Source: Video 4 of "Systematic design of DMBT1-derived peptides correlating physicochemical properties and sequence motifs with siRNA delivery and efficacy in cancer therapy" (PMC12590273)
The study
The authors design 37 cell-penetrating peptides from the human protein DMBT1, mix them with siRNA to form non-covalent complexes, and test binding, serum stability, uptake and gene silencing in cancer cells.

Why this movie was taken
It is one of six matching movies, one per peptide; the caption assigns this one to TDHR, a P211-derived peptide from a group fused to transferrin or CD44 targeting moieties (no label in the frames confirms the peptide). A375 human melanoma cells carry a BacMam GFP early endosome marker (green). The siRNA is labelled with Alexa Fluor 555 (red). Cells were mixed with complexes (50 nM siRNA) for 30 min, washed and reseeded in medium with 2.5% serum. Single panel: fluorescence merged with bright field, IncuCyte, 20×. Captured every 30 min according to the caption; the printed clock runs from 0 h to 21 h 52 min. Field 0.79 x 0.58 mm; scale bar 200 µm.

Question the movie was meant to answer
Does siRNA carried by this peptide appear in the cells, and does its signal coincide with the early endosome marker over time?

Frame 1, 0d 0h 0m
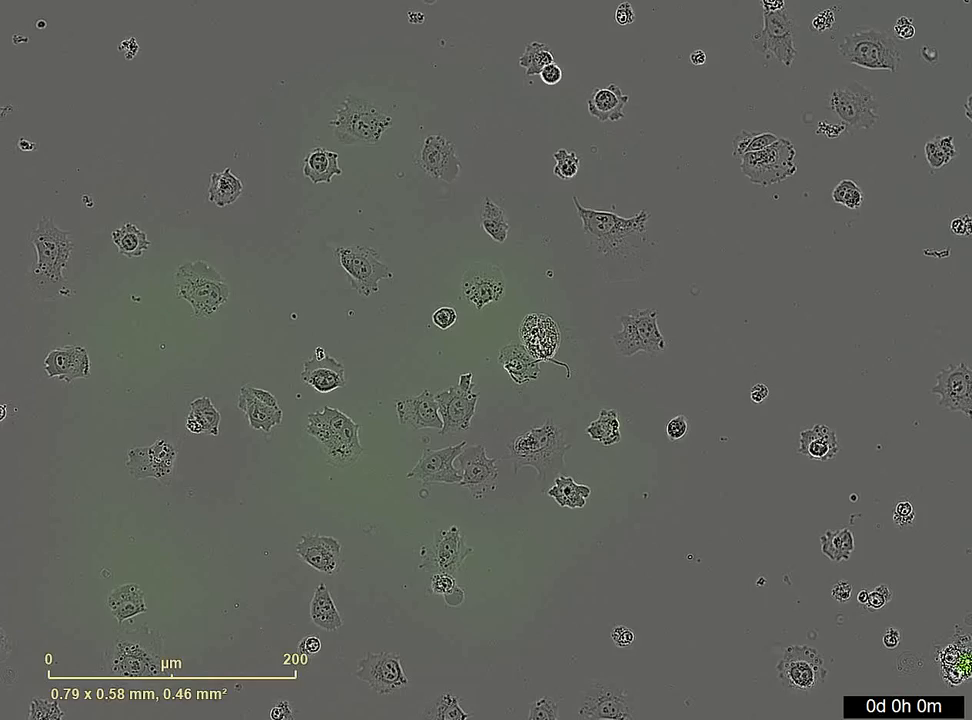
The A375 melanoma cells have been given siRNA that cannot cross the membrane unaided, bound non-covalently to a cationic cell-penetrating peptide. In related systems, such complexes bind surface proteoglycans or, if a targeting motif is fused on, a receptor, and are endocytosed; a heparan-sulfate-binding polycationic peptide, for example, partly colocalized with Rab5 in breast cancer cells (PMC7663799). From early endosomes cargo recycles, moves on to lysosomes or, rarely, escapes to the cytosol, where RISC can use the siRNA. The BacMam GFP marker (commonly a Rab5a fusion) should outline the early endosomes, and Alexa 555 reports where the dye-tagged siRNA is, though not whether it is intact or free.

At clock zero the cells are recovering from reseeding. Many have flattened, with ruffled or pointed edges and visible nuclei, while others remain round or are shrunken and blebbed, either still attaching or dying. That much spreading suggests some time has passed since plating, so this is not the moment of first contact with the complexes. No cell shows Alexa 555 signal, whereas in the five matching movies with other peptides many cells already carry Alexa 555 granules at this clock time. This peptide has therefore probably left far less dye in the cells, unless the display was scaled differently. GFP is clear only in a granular clump at the field's edge; the broad haze extends across cell-free areas, so it does not report endosomes. Little marker expression is detectable yet, leaving colocalization untestable.

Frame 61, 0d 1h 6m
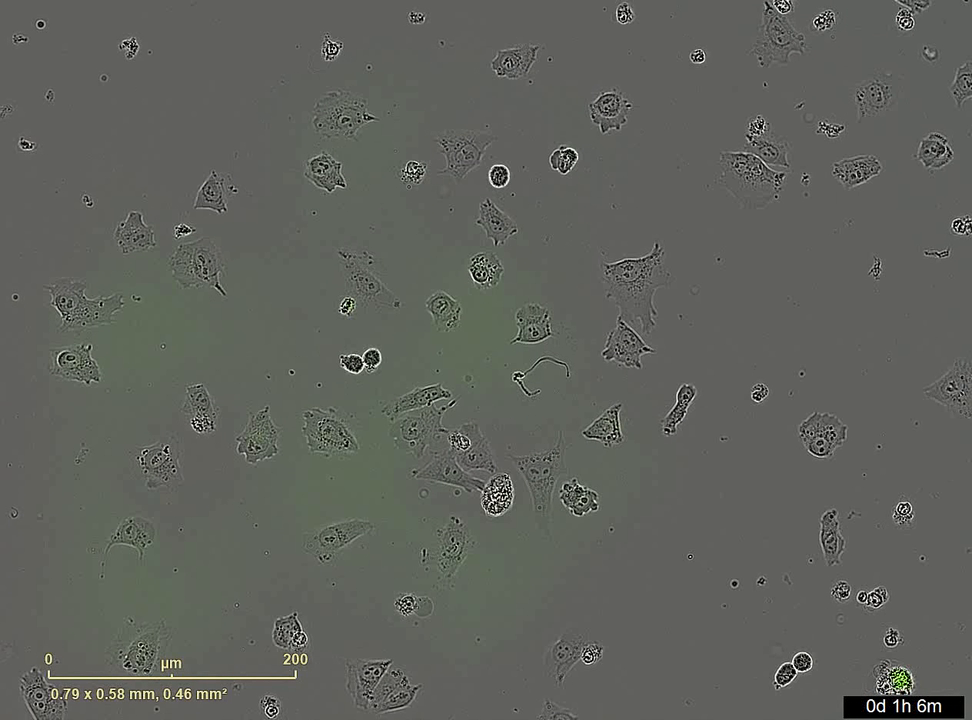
The surviving melanoma cells are finishing attachment and resuming migration and division. Several that were compact now have broad lamellae or drawn-out tails, consistent with actin-driven protrusion and new adhesions. Left of centre, a flattened cell rounded up by 36 minutes and is now a pair of smaller, touching round cells. Another near the lower right followed the same sequence, so both probably divided. Uptake conditions have therefore not blocked mitosis in these cells, and roundness can mean division as well as the attachment or death suggested earlier.

The large granular body has travelled roughly 130 µm to settle beside the central cells, most of it in the first 36 minutes, too far for crawling and so suggesting a loosely held dead cell or aggregate. The GFP-bright clump has also shifted inward from the edge, and a small, bright granular fragment has arrived; both could be dying cells or autofluorescent debris. More convincing is one living, spread cell to the left of the central cluster, which from 36 minutes holds a faint granular GFP patch beside its nucleus. That is where endosomes often gather, so it may be the first marker-expressing cell, although single endosomes are not resolved. No distinct Alexa 555 signal has appeared there or elsewhere; any internalized siRNA remains below what this display reveals.

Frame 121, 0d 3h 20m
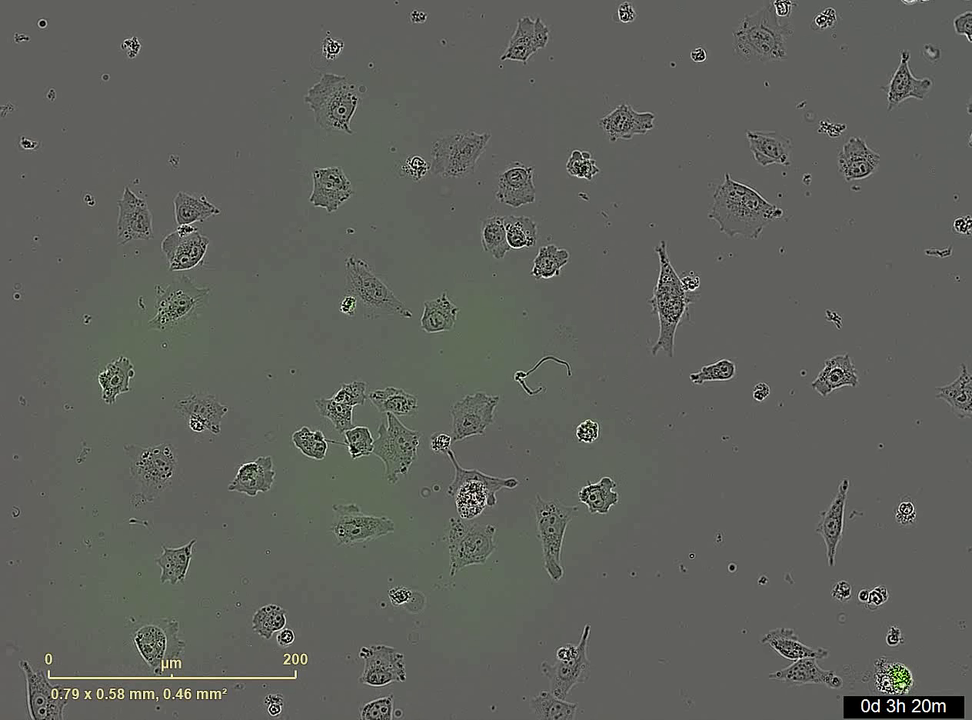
The surviving melanoma cells are completing division and returning to migration, while at least one other is collapsing. The lower-right pair has re-spread into two tapered cells, supporting the earlier reading of mitosis. A third cell, left of the central cluster, was flat, rounded up by 2 h 2 min and is now two small cells joined by a fine strand, probably an intercellular bridge left by cytokinesis, although a retraction fibre could look similar. Another round cell simply flattened, as expected for late attachment.

Right of the central cluster, a triangular cell narrowed to a spindle and then shrank into a granular ball with clearer GFP-channel signal. This suggests death, possibly apoptosis, concentrating existing marker or adding autofluorescence, and strengthens the earlier caution about bright clumps. A spread cell now overlaps the large granular body; engulfment cannot be judged. The living marked cell to the left keeps its granular GFP patch beside the nucleus while it moves and changes shape, as endosomal marker in a healthy cell would and debris would not. It shows no Alexa 555 signal, so the one cell in which overlap could be looked for shows none.

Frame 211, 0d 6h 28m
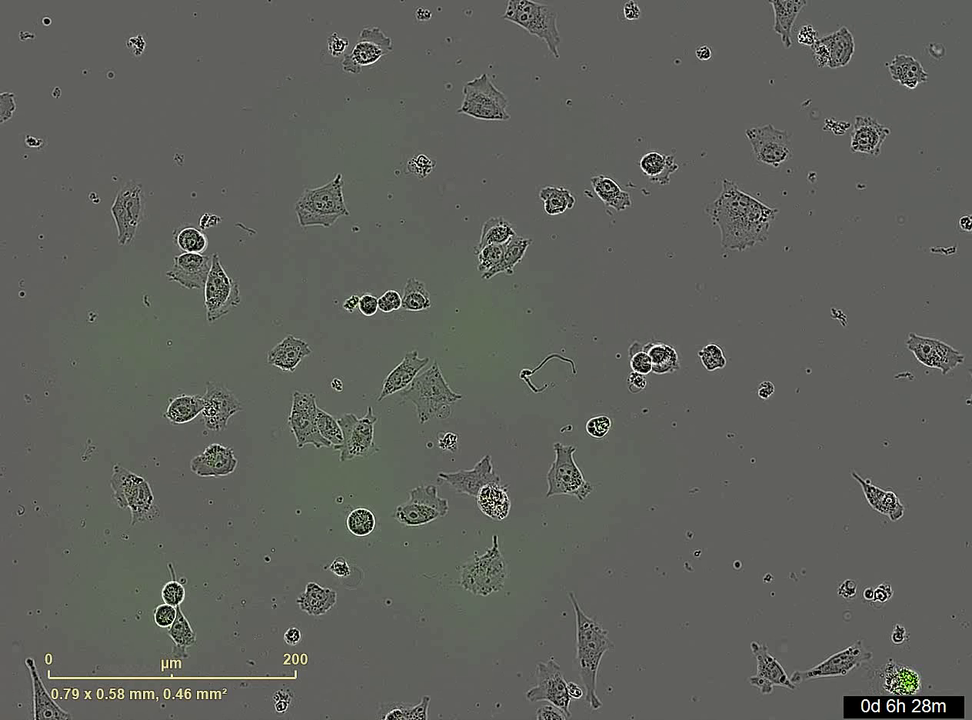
The melanoma cells keep dividing while their spread neighbours keep migrating. Left of centre, beside the small GFP-bright fragment, a large flat cell still spread at 5 h 4 min has become two small round cells touching in a row, so it rounded, and probably divided, within 84 minutes. In the upper-left group a cell was round at 4 h 9 min and a touching pair by 5 h 4 min, another probable division. At the lower left a similar touching pair sits beside a spread cell, with a thin process probably left as a retraction fibre. A single smooth, round cell below the central cluster may be in mitosis. If endosomes hold siRNA, division would share it, and the marker, between daughters.

The GFP-bright ball right of the cluster has lost its lumpy surface but stays round for three hours without re-spreading. That favours death over mitosis, perhaps with late swelling. The large granular body stays in contact with the spread cell touching it, suggesting adhesion; engulfment remains unproven. Weak mixed signal from both channels has begun to grow in that body. In the living marked cell at the left, the GFP patch beside the nucleus is now stronger than in the first hours, consistent with BacMam expression building, though it does not resolve into single endosomes. Alexa 555 puncta are still absent there, so uptake is not demonstrated.

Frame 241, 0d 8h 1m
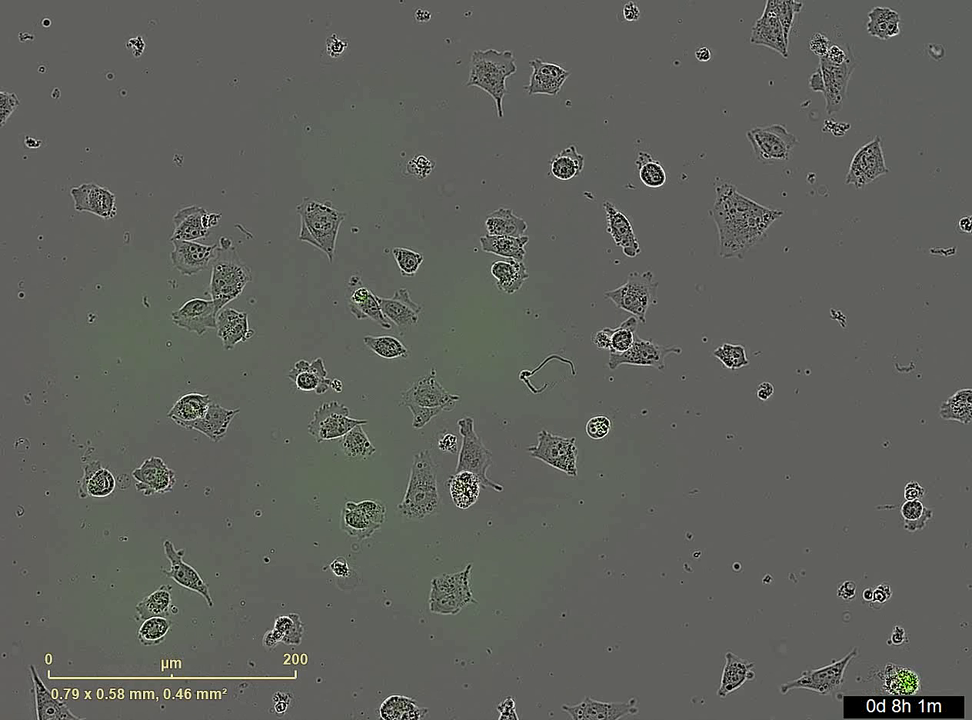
The rounded melanoma cells are re-adhering and spreading, which supports the earlier reading of mitosis. The touching pair beside the small GFP-bright fragment is gone, replaced by flat, tapered cells with lamellae, and the lower-left pair is widening into ovals as its spread neighbour moves off. In the upper-left group, one round and two flat cells have become five spread ones, so divisions probably occurred there, although immigration is possible. The single round cell below the central cluster has flattened in place with a notched outline; it may be two apposed daughters or one respreading cell.

The GFP-bright fragment now overlaps a spread cell, so its glow could be mistaken for that cell's endosomes; whether it is engulfed is unclear. The ball right of the cluster stays round, with coarse vacuole-like contents and about the same GFP-channel signal as before, fitting a dead cell that still holds its protein or autofluorescence. The living marked cell has migrated further left with its GFP patch, and a few other cells show fainter signal, partly inseparable from haze. A thin rim of apparent Alexa 555 signal on one side of the marked cell is paired with an opposite colour fringe, so it is better explained by the cell moving between channel exposures than by siRNA. Without Alexa 555 puncta, siRNA delivery remains undemonstrated.

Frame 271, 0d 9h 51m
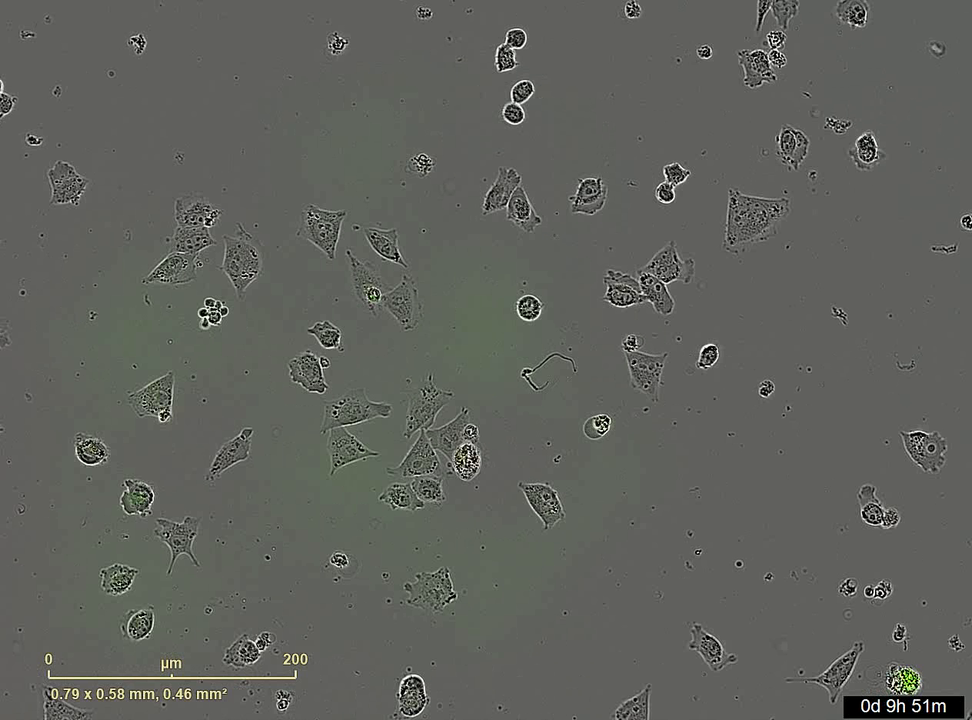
The melanoma cells are cycling and dying side by side. At the upper centre, two neighbouring spread cells have been replaced by two pairs of small, round, touching cells. Both probably rounded and divided within 110 minutes, perhaps as sisters still in near-synchrony. Below the central cluster, the notched cell's place is empty and two small flat cells adjoin nearby, favouring the earlier reading of apposed daughters.

In the upper-left group, four cells remain spread while the fifth has apparently broken into a grape-like cluster of smooth blebs. That is typical of apoptosis, in which caspase-activated actomyosin contraction drives blebbing. Right of the cluster, the long-rounded ball has swollen out a smooth, clear blister, as when water enters under a membrane that has come away from its cytoskeleton. That fits a dead cell passing into secondary necrosis. Neither death can be tied to the siRNA.

The GFP-bright fragment travels with its cell and now lies over the cell body, making engulfment more plausible. The mixed signal in the large granular body has grown steadily since about 4 h, but autofluorescence or dye sticking to dead material could explain it. The marked cell, now compact and farther left, carries the same granular GFP patch it has shown since the first hour, brighter than before and possibly endosomal, without Alexa 555 puncta, so delivery remains unproven.

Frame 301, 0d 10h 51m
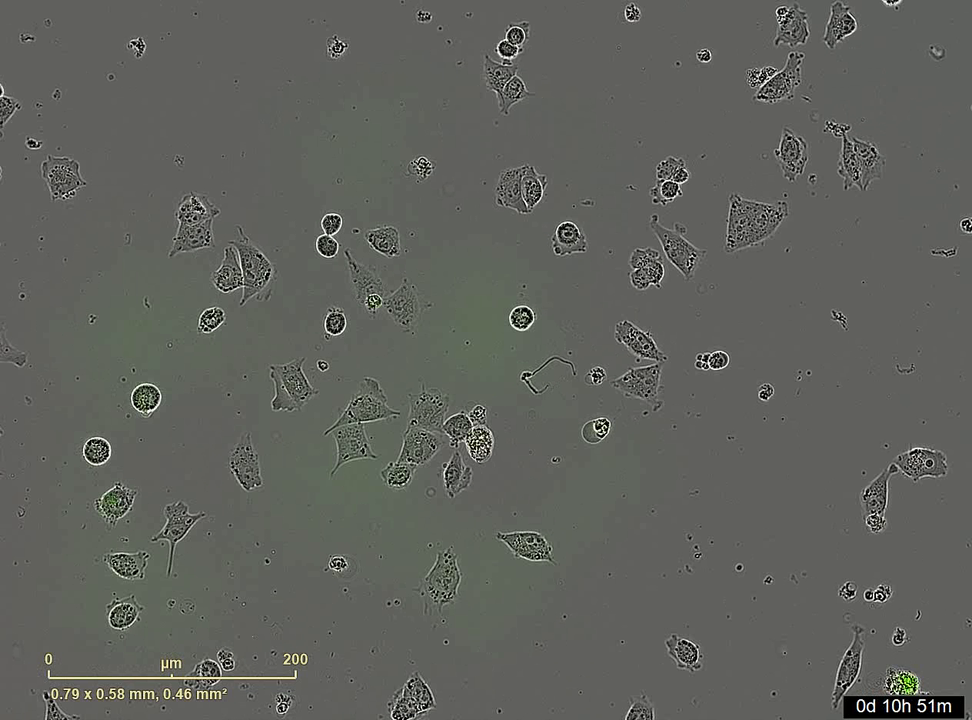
The melanoma cells continue to divide and re-spread. Above the GFP-bright fragment, a flat cell has become two small, round, touching cells, so it probably rounded and divided within the hour. At the upper centre, one round pair has flattened while the other stays round, so the two are not closely synchronized in re-adhesion. At the left, a triangular cell has rounded into a smooth sphere, probably entering mitosis.

The grape-like cluster I called apoptotic has been replaced, at the same spot, by one compact, granular oval body that has not re-spread. Blebs can retract in living cells, where they also accompany spreading and cytokinesis (PMC6391022), so recovery is possible; a dying cell whose blebs have collapsed or been shed would look the same, and the next hours should decide.

The granular, GFP-positive cell at the left has moved and extended pointed edges while keeping its signal. Living cells do this and debris does not, making genuine marker expression more likely, though single endosomes are not resolved. The newly rounded sphere beside it also shows weaker granular GFP. Neither cell shows Alexa 555 puncta, so no colocalization is seen.

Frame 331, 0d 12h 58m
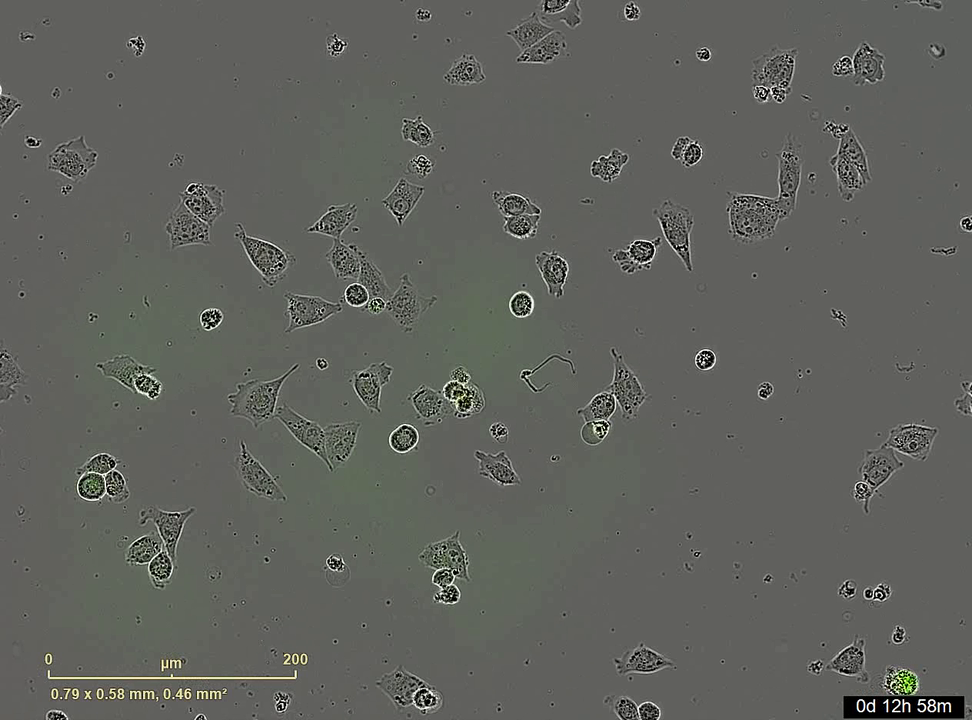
The melanoma cells are completing divisions, starting new ones and dispersing. At the left, the two smooth spheres have each been replaced by a touching pair, one pair with a flat cell beside a small lumpy one. This supports mitosis, with daughters re-spreading at different rates. The granular, GFP-positive cell has apparently rounded against the lower pair while keeping its signal. It is probably entering mitosis, which would favour a living, marker-expressing cell, though rounding also thickens the cell and makes the same GFP look brighter.

The central cluster has broken up as its cells migrated apart, leaving one large, smooth round cell that is probably mitotic. Farther up and to the right, another smooth sphere has stayed round since 9 h 51 min, at least three hours, longer than an ordinary mitosis and so perhaps arrested or failing. The blistered dead cell persists with a living cell now pressed against it, and the compact body left by the grape-like cluster has still not re-spread, which strengthens the apoptotic reading.

The large granular body has moved again, and two dense round bodies now lie against it with stronger mixed signal from both channels. They may be dying cells, or daughters of the compact cell formerly beside it. Overlap here could be autofluorescence or dye trapped in dead material, so endosomal colocalization in healthy cells remains unproven.

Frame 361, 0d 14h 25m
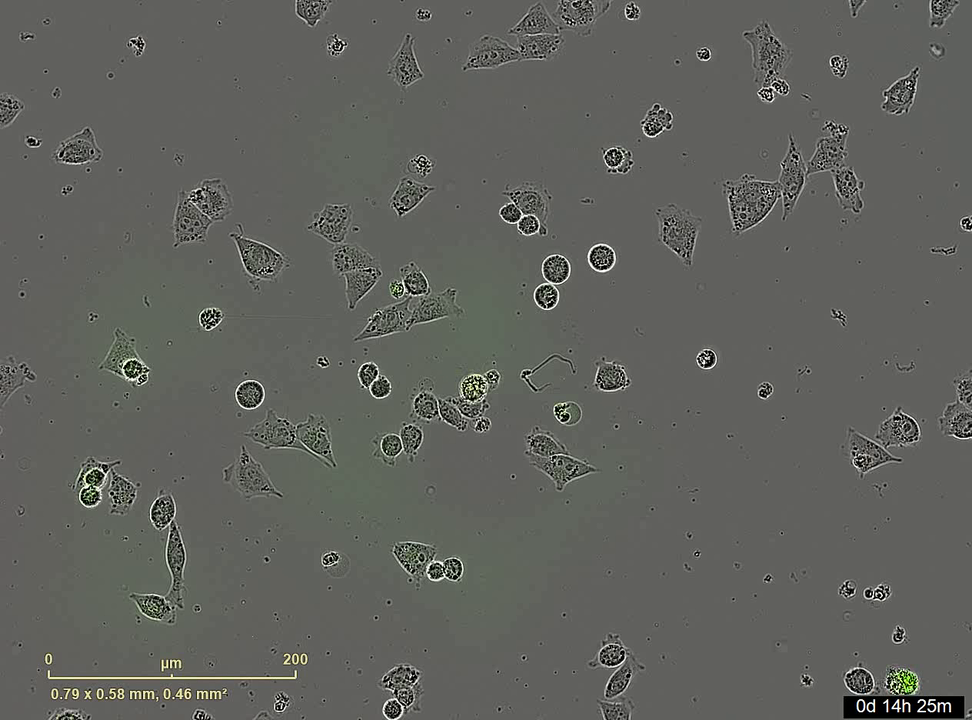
The marker-expressing melanoma cell at the left has probably divided: the rounded, granular GFP-positive cell is now two touching round cells, both GFP-positive. This supports the earlier guess that mitosis shares the marker between daughters, and is the best evidence yet that this glow belongs to a living cell. The other pair nearby, from the sphere of 10 h 51 min, is GFP-positive too. Faint granular GFP also shows in a few spread cells, including one at the lower left, probably as BacMam expression builds, though single endosomes are not resolved.

Division continues elsewhere. The large round cell from the central cluster is replaced by two re-spreading cells, and a flat cell above it by a touching round pair. Right of centre, two new smooth spheres have joined the one that has been round since 9 h 51 min.

The two dense bodies on the large granular body are gone, and small flat cells now adjoin it. They were more likely daughters than dying cells, their mixed signal coming from the body beneath, which keeps both signals. The blistered dead cell has been left alone as its living neighbour moved away, its clear bleb still swollen. Alexa 555 remains unconvincing in healthy cells, so delivery is still unproven.

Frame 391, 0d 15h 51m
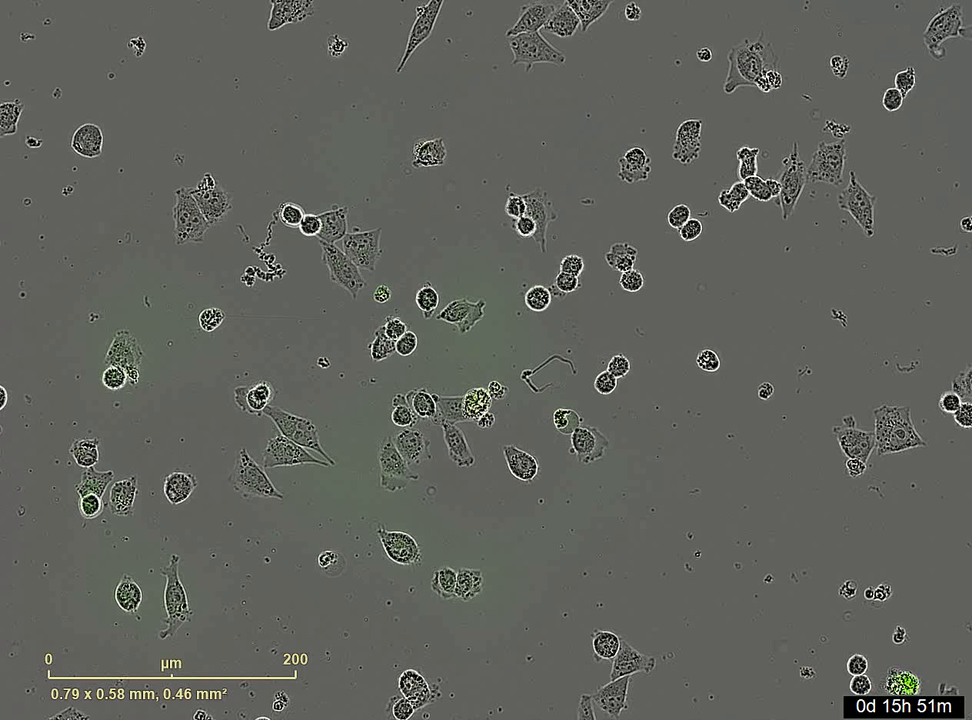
The melanoma cells have gone through another burst of division. Of the three large spheres right of centre, two have been replaced by touching pairs, supporting mitosis, while one stays single; it appears to be the sphere already round at 9 h 51 min, so its mitosis, if that is what it is, is badly delayed. At the upper right, flat cells have likewise become round pairs, and an unusually large spread one has become a cluster of about three lobed bodies, either several daughters or blebbing. A three-way division would fit a large, perhaps polyploid cell; cancer cells can survive spontaneous multipolar mitosis (PMC13325660).

The daughters of the GFP-positive cell at the left have diverged: one appears to be re-spreading while the other stays round, and both keep their marker, as expected for living sisters. The GFP-positive cell at the lower left has pulled in its edges to an oval, perhaps before mitosis.

The GFP-bright fragment now lies free of any cell, so adhesion explains its earlier travel better than engulfment. Where a tailed cell sat, a beaded string remains beside a new round pair, perhaps shed retraction fibres or remains of a dying cell.

Combined signal still marks mainly the large granular body and the blistered dead cell. Healthy cells show no clear Alexa 555 puncta.

